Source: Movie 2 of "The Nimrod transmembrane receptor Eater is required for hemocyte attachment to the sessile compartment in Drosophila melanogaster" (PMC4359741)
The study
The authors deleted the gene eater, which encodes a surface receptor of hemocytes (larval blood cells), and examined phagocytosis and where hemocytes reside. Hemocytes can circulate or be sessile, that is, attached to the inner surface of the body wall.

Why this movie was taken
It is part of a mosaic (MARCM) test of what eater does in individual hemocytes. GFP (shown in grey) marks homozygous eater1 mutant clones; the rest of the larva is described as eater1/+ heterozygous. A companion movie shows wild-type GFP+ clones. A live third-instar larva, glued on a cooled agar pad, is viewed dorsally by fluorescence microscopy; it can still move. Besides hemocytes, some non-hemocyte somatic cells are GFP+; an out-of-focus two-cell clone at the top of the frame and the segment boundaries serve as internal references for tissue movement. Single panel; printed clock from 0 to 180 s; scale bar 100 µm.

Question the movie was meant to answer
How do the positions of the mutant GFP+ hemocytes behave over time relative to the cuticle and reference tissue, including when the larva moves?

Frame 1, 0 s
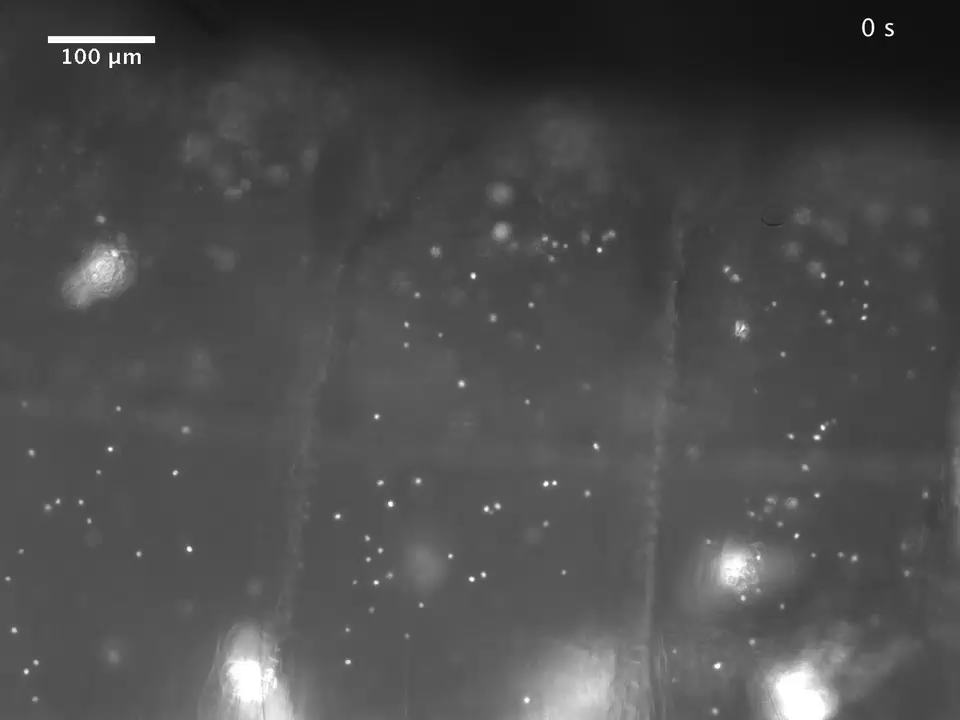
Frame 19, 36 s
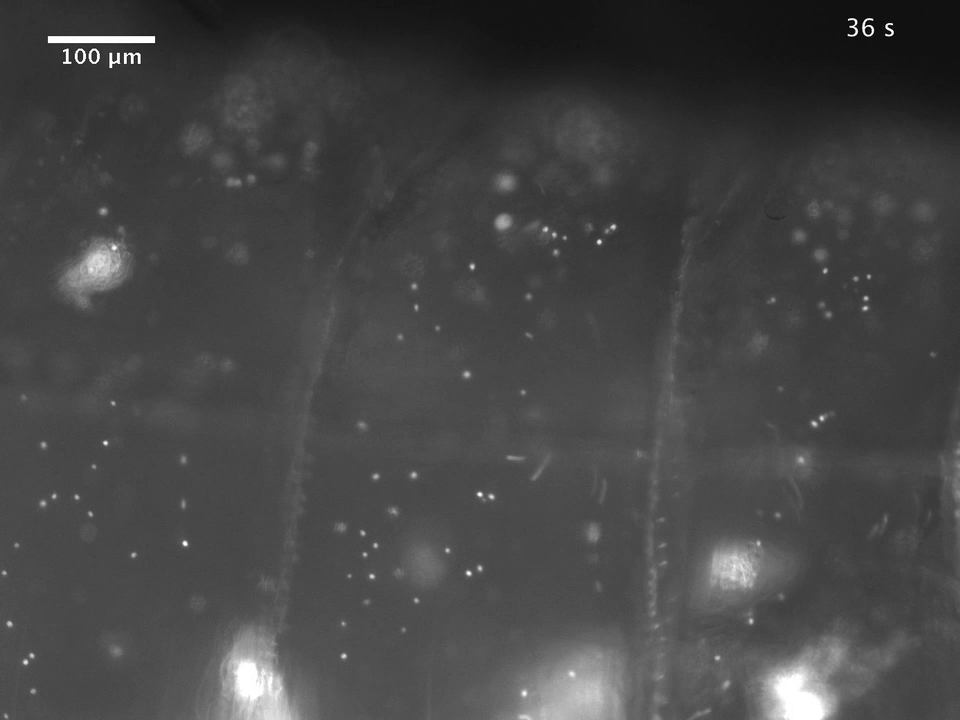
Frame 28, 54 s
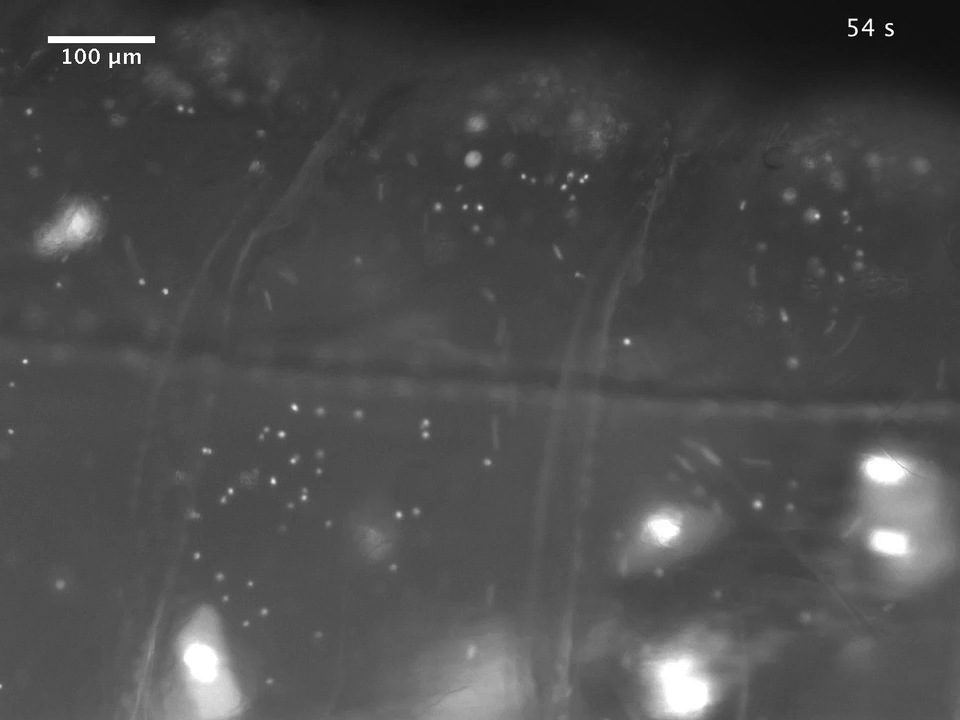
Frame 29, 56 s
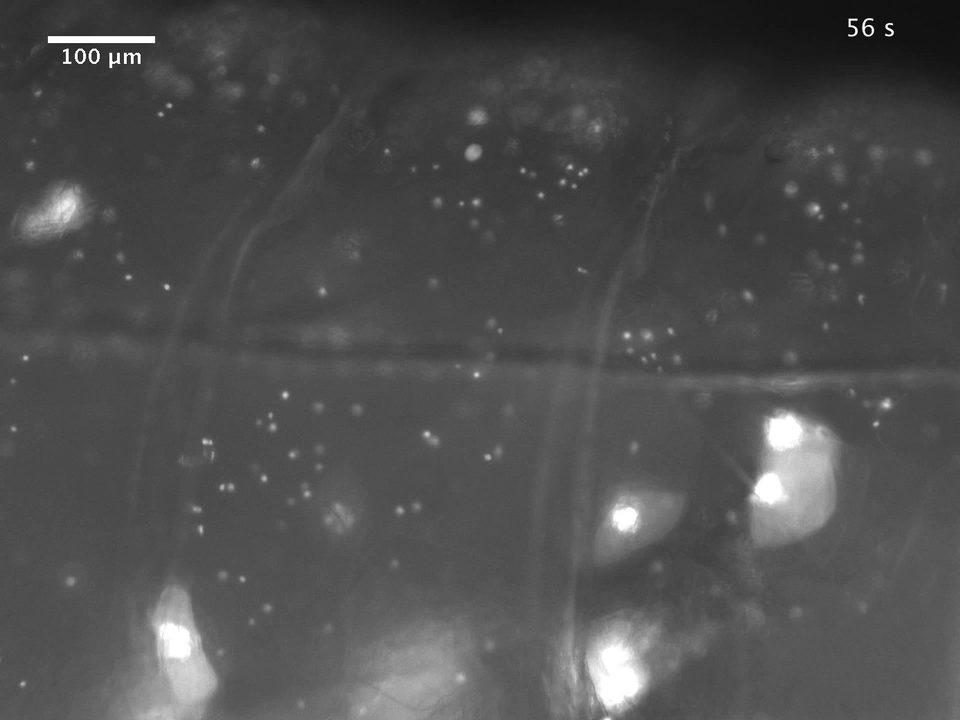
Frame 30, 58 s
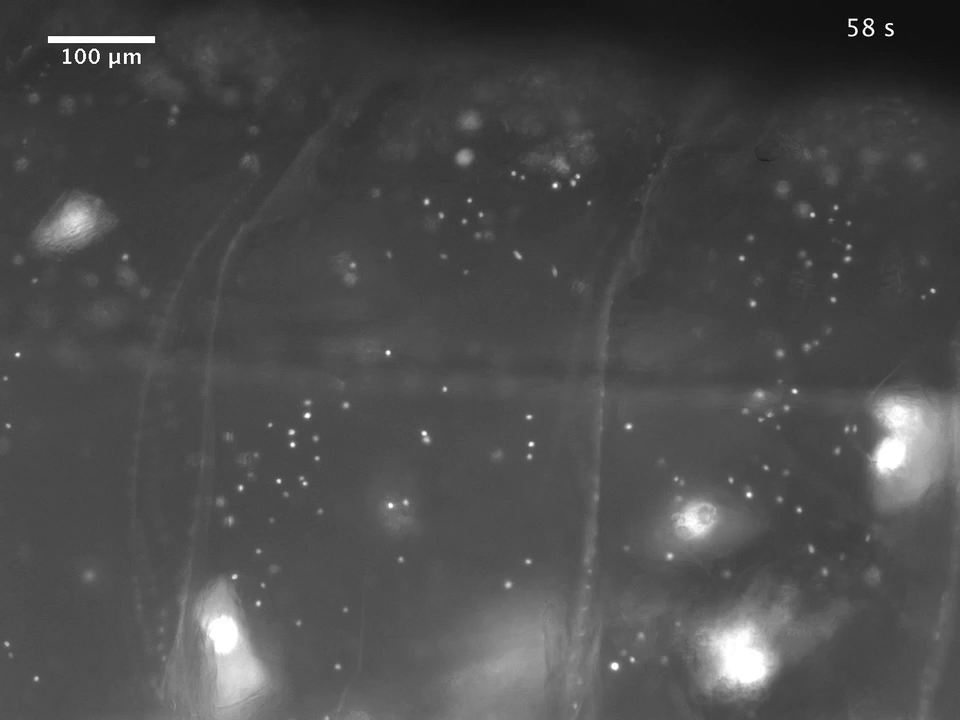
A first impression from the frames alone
Segmentally repeated clusters of blurred round bodies persist through every contraction and may be an overlooked attached population. Seen: near the curved lateral edge, each segment carries a patch of many out-of-focus round spots. The patches recur once per segment and reappear at the same segmental position in the quiet frames at 0-40, 76-86, 118-148 and 174-180 s, travelling with the wall while sharp hemocytes scatter. The notes do not discuss them. Known: sessile hemocytes of normal larvae occupy segmental patches, and oenocytes also form segmental lateral clusters. Inference: if these are defocused GFP+ hemocytes, some eater1 cells remain in lateral patches and the in-focus cells overstate the loss. If they are autofluorescent oenocytes or other tissue, they make a better wall reference than the single two-cell clone.

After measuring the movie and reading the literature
Fixed blurred lateral bodies probably not blood cells
In one mutant fly larva, a few blurred round bodies at the side of each of three segments keep their places through every contraction, but 6 of the 7 that could be measured cleanly stay about twice as wide as neighbouring in-focus blood cells, so they are more likely body-wall tissue than overlooked attached blood cells.

No cell-type marker, z-stack or unlabelled larva is available, so what these bodies are cannot be proved here. What can be tested is whether they are real, fixed, and shaped like blood cells.

They are real. Blurred round bodies occur at the lateral edge in 3 of 3 segments and in all four quiet intervals of this one larva. Many are fixed. When the blurred spots of one interval are fitted onto another, the best shift agrees with the movement of the wall in 14 of 18 comparisons; sharp blood cells give 2 of 15. The wall movement was partly defined by the same bodies, and the middle segment succeeds in only 3 of 6. Seven hand-followed bodies keep their arrangement to a median of 3-6 pixels after shifts of up to about 56 pixels.

One result goes against a simple split. By raw matching, 77 of 176 blurred spots and 59 of 119 sharp spots find partners, above their chance levels of 24% and 35%. Wild-type sharp cells reach 446 of 559 with the same method. So not every blurred spot persists, while the authors' contrast between mutant and wild type holds.

Are the fixed bodies attached blood cells? When contractions bring the wall towards focus, five neighbouring blood-cell-like spots narrow to 1.6-2.5 pixels. Six of seven cleanly fitted bodies remain at 4.3-6.7, like the two-cell clone that the authors call non-hemocyte (5.2-5.7), and b and c carry more fitted light than those neighbours. This favours body-wall tissue. It is not conclusive: the bodies may lie deeper, their width is still falling with focus, and a wide-aperture light measure overlaps with blood cells.

The seventh body, d, narrows to 2.1 pixels. It may be an attached mutant blood cell, a small fixed structure, or successive cells.

The wild-type movie shows no comparable clusters, but also a different region. In the source, Fig. S1B is cropped around the two-cell clone and the Movie 2 still shows the patches without comment; Figs 3-5 show other experiments. The legend claims only that the majority of mutant cells move and notes non-hemocyte clones. The nearest other paper opened, PMC6852320, reports loss of dorsal and lateral sessile cells in eater1 larvae.

I conclude that the observation stands, the "overlooked attached population" reading is unlikely for most of the measured bodies, and the "better wall reference" reading is plausible. What is left as new is small.

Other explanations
1) Single attached eater1 hemocytes lying deeper than the focal plane (0.15). For: fixed position, overlapping wide-aperture flux, depth unmeasured. Against: width and fitted light of 6 of 7.
2) Small clumps of attached hemocytes (0.1). For: fitted flux about 2-4 times that of sharp neighbours. Against: b, c, e are single smooth discs in frames where close cell pairs resolve.
3) Large sessile blood cells such as crystal cells (0.05). For: Fig. 5A shows them larger than plasmatocyte nuclei. Against: the source reports them absent or nearly absent from the sessile state in eater1 larvae (Fig. 4).
4) Dirt, codec or camera artefact (0.02). Against: they move with the wall and respond to focus; mottling on some discs is probably codec texture.
Remaining 0.03: other.
Compatible with the best explanation: d (1 of 7) is an attached hemocyte among non-hemocyte cells, about 0.22; it could instead be a small fixed structure or successive cells.

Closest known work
Nearest: PMC4359741 (source, passages opened): same movie, majority not stationary, non-hemocyte GFP+ clones noted. Left as new: only that some lateral bodies in this one larva are fixed, wide and undescribed.
PMC6852320 (passages opened): eater1 larvae lack sessile hemocytes, dorsal and lateral; whole-larva imaging, not MARCM. Counts against a large attached lateral population.
PMC5537569 (passages opened): hemocyte pockets with sensory neurons, epidermis, muscle and oenocytes; normal eater; supplies candidate tissues only.
PMC4357286 (passages opened): cites cluster loss in eater mutants.
PMC4976899 (passages opened): larval oenocyte clusters; nothing on live autofluorescence.
PMC13167029 (searched within, no match).

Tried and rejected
Raw match fraction as a separator of blurred and sharp spots: failed, 77/176 against 59/119. My earlier comparison of mutant (16-41%) with wild-type (63-85%) re-matching used different registrations; a check repeats it with one method (59/119 against 446/559). Wide-aperture flux: overlaps. Lull fits of a, f and h in some lulls failed or absorbed neighbours. g2 locks onto a sharp cell in lulls B-D. Radial profiles did not settle defocus against true size. Assigning the bodies and the two-cell clone to the same tissue from position alone: untested. Literature searches for oenocyte autofluorescence and GAL80 leak: no usable paper.

